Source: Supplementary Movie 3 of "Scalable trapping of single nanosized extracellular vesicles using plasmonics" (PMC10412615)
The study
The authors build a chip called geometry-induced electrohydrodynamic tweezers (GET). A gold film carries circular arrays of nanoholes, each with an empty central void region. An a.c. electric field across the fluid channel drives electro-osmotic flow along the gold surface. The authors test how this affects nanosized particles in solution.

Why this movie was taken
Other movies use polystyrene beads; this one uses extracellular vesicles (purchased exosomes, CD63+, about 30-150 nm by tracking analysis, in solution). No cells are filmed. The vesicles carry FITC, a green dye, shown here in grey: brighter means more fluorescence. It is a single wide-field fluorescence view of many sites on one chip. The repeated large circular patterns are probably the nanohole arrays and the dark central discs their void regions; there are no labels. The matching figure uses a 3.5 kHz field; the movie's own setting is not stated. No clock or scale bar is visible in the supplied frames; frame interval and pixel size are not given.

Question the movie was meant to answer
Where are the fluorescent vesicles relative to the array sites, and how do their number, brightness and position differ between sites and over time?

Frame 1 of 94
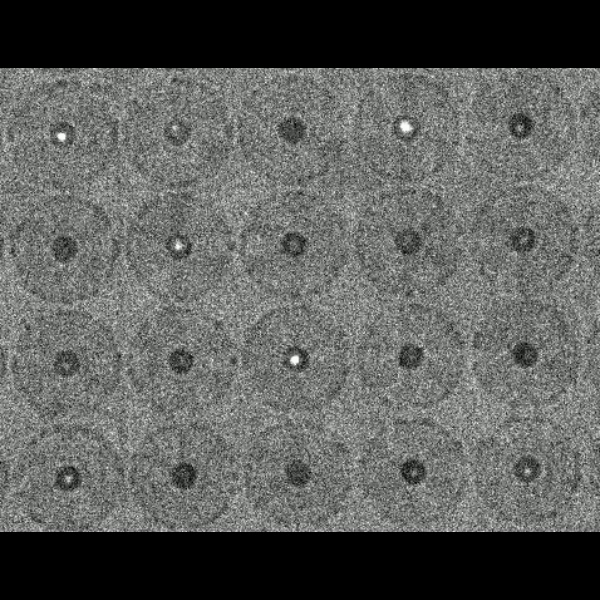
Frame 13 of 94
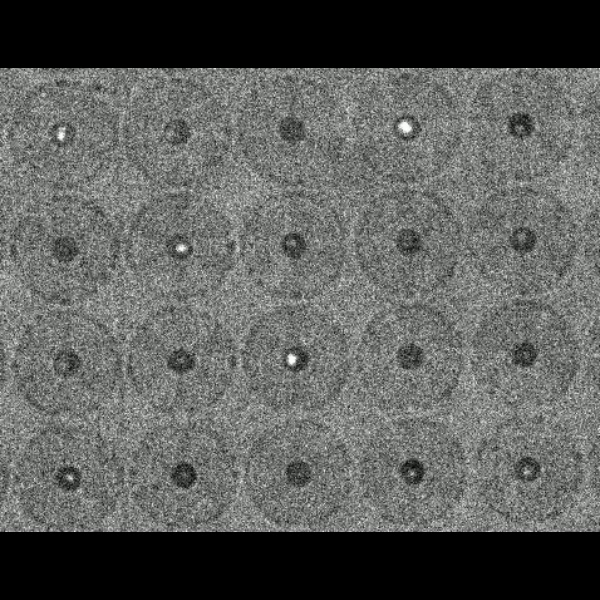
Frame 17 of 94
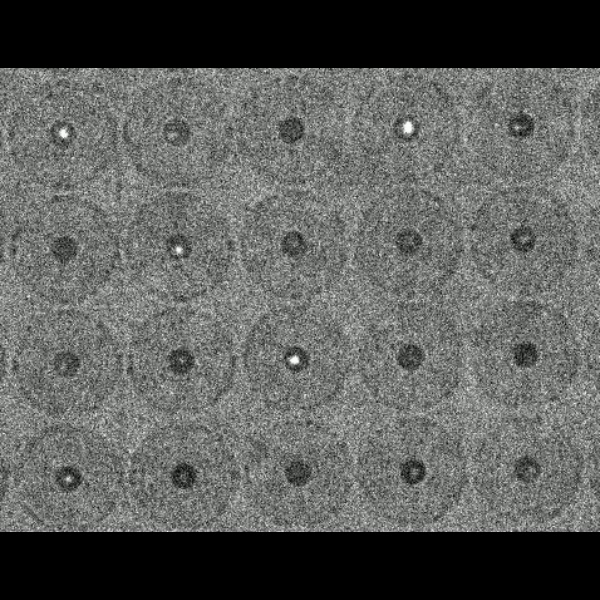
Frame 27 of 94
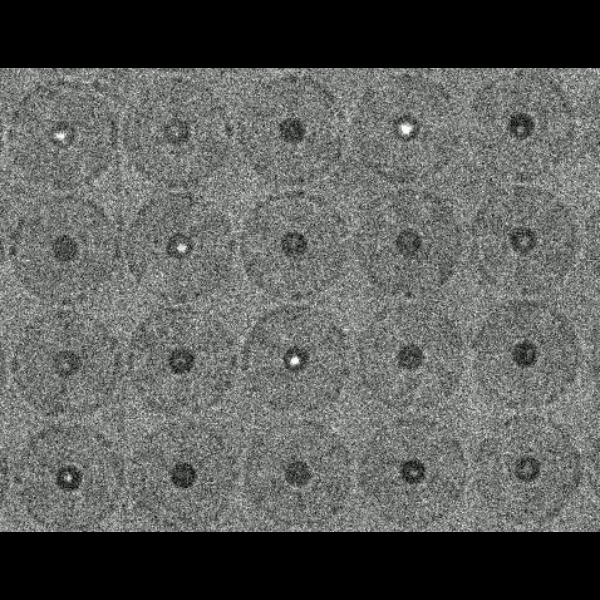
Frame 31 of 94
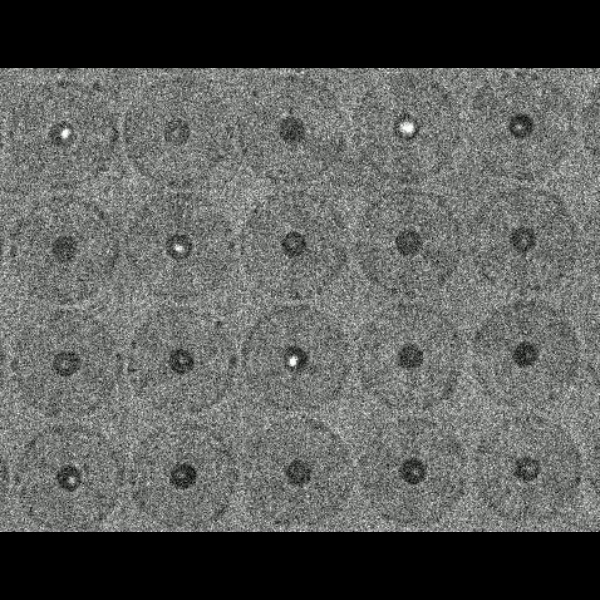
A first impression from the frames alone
How far a vesicle strays may report hydrodynamic size independently of its dye brightness. Notes: the brightest vesicle strays about 1.5 units against 1.9-2.1 for the other three, while the much dimmer bottom-left vesicle strays no more than those three. Established physics: in a trap made by converging flow, the restoring force scales with drag, so the relaxation rate is set by the flow gradient alone while positional variance is the diffusion coefficient divided by that rate. Inference: with equal gradients at all sites, the brightest object would be roughly 1.6-2 times larger hydrodynamically, and the bottom-left one similar in size to the bright ones but carrying much less dye. Dye load and size would then be separate properties of single vesicles. Five sites, localisation noise and motion blur keep confidence low.

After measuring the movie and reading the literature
Vesicle wander does not report size here
The brightest of five trapped vesicles wanders slightly less, but identical plastic beads can show the same trend when several share a trap, and at the three sites the authors sized by electron microscopy the wandering in this movie ranks opposite to size, so it does not show that wander measures vesicle size independently of dye.

First, what is missing: the number of vesicles in the brightest trap is unknown, Movie 2 (two beads reduced to one) was not opened, and no other vesicle movie was examined. The cause of the small stray is therefore untested.

The movie holds 47 distinct images and the chip is steady to 0.03 px. I recover the first reader's numbers: the brightest vesicle strays 1.51 px on average, the other bright ones 1.81-2.06, the dim bottom-left one 1.71. But its variance differs significantly from only 2 of the other 4, uncorrected, and its rms falls from 1.95 to 1.49 px between halves. Over seven sites brightness does not predict stray. Injected spots show that localisation error is too small to explain the difference.

The interpretation assumes equal traps. In Movie 1 that holds: 15 single 100 nm beads stray alike within sampling error. In Movie 7, at 2 kHz, it is less clear: dim beads vary more than expected. Movie 7 also shows that identical beads can mimic the finding: at the highest concentration, across 23 traps, variance falls as 1/brightness (exponent -1.03 +/- 0.14). In the next panel, 13 traps, the fitted slope is not significant. Several beads per trap, which the supplement reports, would do this. The brightest vesicle spot has 1.7-2.6 times the flux of the other bright ones and the widest profile, so more than one vesicle or a cluster is my leading reading, at about 40%. Against it, the spot is round and the authors state one vesicle per trap; chance is close behind.

Fig. 3a shows the same layout with three sites sized by electron microscopy. At 3 of 3, stray ranks against prediction: 95 nm 2.27 px, 74 nm 1.96, 44 nm 1.35. The 95/44 variance ratio is 2.8 where 0.46 is expected; 95 against 74 nm alone is not significant. Brightness rises with size at these three, so separate dye and size is not shown. The filmed vesicles being the SEM ones is inferred, and three sites can fall in this order by chance one time in six.

Size from stray is the source paper's own idea, though its scatters overlap heavily by eye. Flow nanometry already gives size and intensity separately, and later electrohydrodynamic tweezers size released vesicles by free diffusion, part of the proposed check. What is left is a modest difference at one site, an unsupported reading, and a reversed ranking worth rechecking in the authors' raw data.

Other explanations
R1 (first reader): equal gradients, variance proportional to 1/size, brightest vesicle larger. About 12% that R1C4 is simply a larger single vesicle; about 5% that the full size-independent-of-dye reading is right. For: Movie 1, 15 single 100 nm beads at 3.5 kHz, variance CV 0.079 against 0.077 from sampling, so gradients are equal there. Against equal gradients elsewhere: in Movie 7 at 2 kHz, dimmest-class beads (1e8) have CV 0.46 against 0.19 expected and the five 1e6 beads stray 0.12-0.22 um. Against 1/size: 3 of 3 SEM sites rank the wrong way. Bead movies show no inverse scaling: 20 nm about 0.09 um, 100 nm about 0.10 (1e8; both labelled 2 kHz), 200 nm about 0.11 (3 kHz), but exposure, occupancy, scale and frequency differ and the SI gives 3 kHz for 20 nm, so this is indicative only.
R2: chance or selection, about 30%. For: p 0.01-0.25 uncorrected, halves 1.95 and 1.49. Against: p=0.004 versus pooled bright sites.
R3: motion blur, about 10% as sole cause. Wide spots; amplitude and width anticorrelate (-0.27 to -0.83); adding spot width to centroid spread makes the brightest the most spread (4.75 px per axis against 2.4-3.8 at the five compared), though clipping inflates this.
R4: saturation or localisation error, under 5% (injection).
R5: stage drift, 0.03 px; excluded.

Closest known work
Nearest: PMC10412615 (source, opened): same field; claims larger vesicles are more stable, with SEM. Left as new: only the reversed ranking at 3 sites in this movie and the brightness-variance trend in 23 bead traps, neither a new phenomenon.
PMC13002945 (opened by passages): electrohydrodynamic tweezers that size released beads and vesicles by free diffusion and relate size to interferometric contrast; no dye and no in-trap stray used for sizing in the passages read.
PMC5036154 (opened by passages): flow nanometry gives size and emission intensity of single vesicles separately, intensity proportional to radius squared; membrane-tethered.
PMC8745383 (abstract only): heterogeneous fluorophore number per vesicle.
PMC3382431 (abstract only): closed-form rms fluctuations in aqueous quadrupole traps.

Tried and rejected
Stage drift (0.03 px), localisation error and clipping (injection) and common-mode motion (x correlations at most 0.26) were tested and rejected as causes. Flux against variance over seven vesicle sites: no trend (+0.36, p=0.43). Text-overlay peaks in bead movies were excluded by rms cut-offs. The first Movie 1 run returned nothing and was redone. Micrometres rest on an assumed 15.5 um pitch; the Fig. 3a scale bar suggests up to about 18 um, so absolute values carry about 20% uncertainty. Movie 2 and the other vesicle movies were not opened.

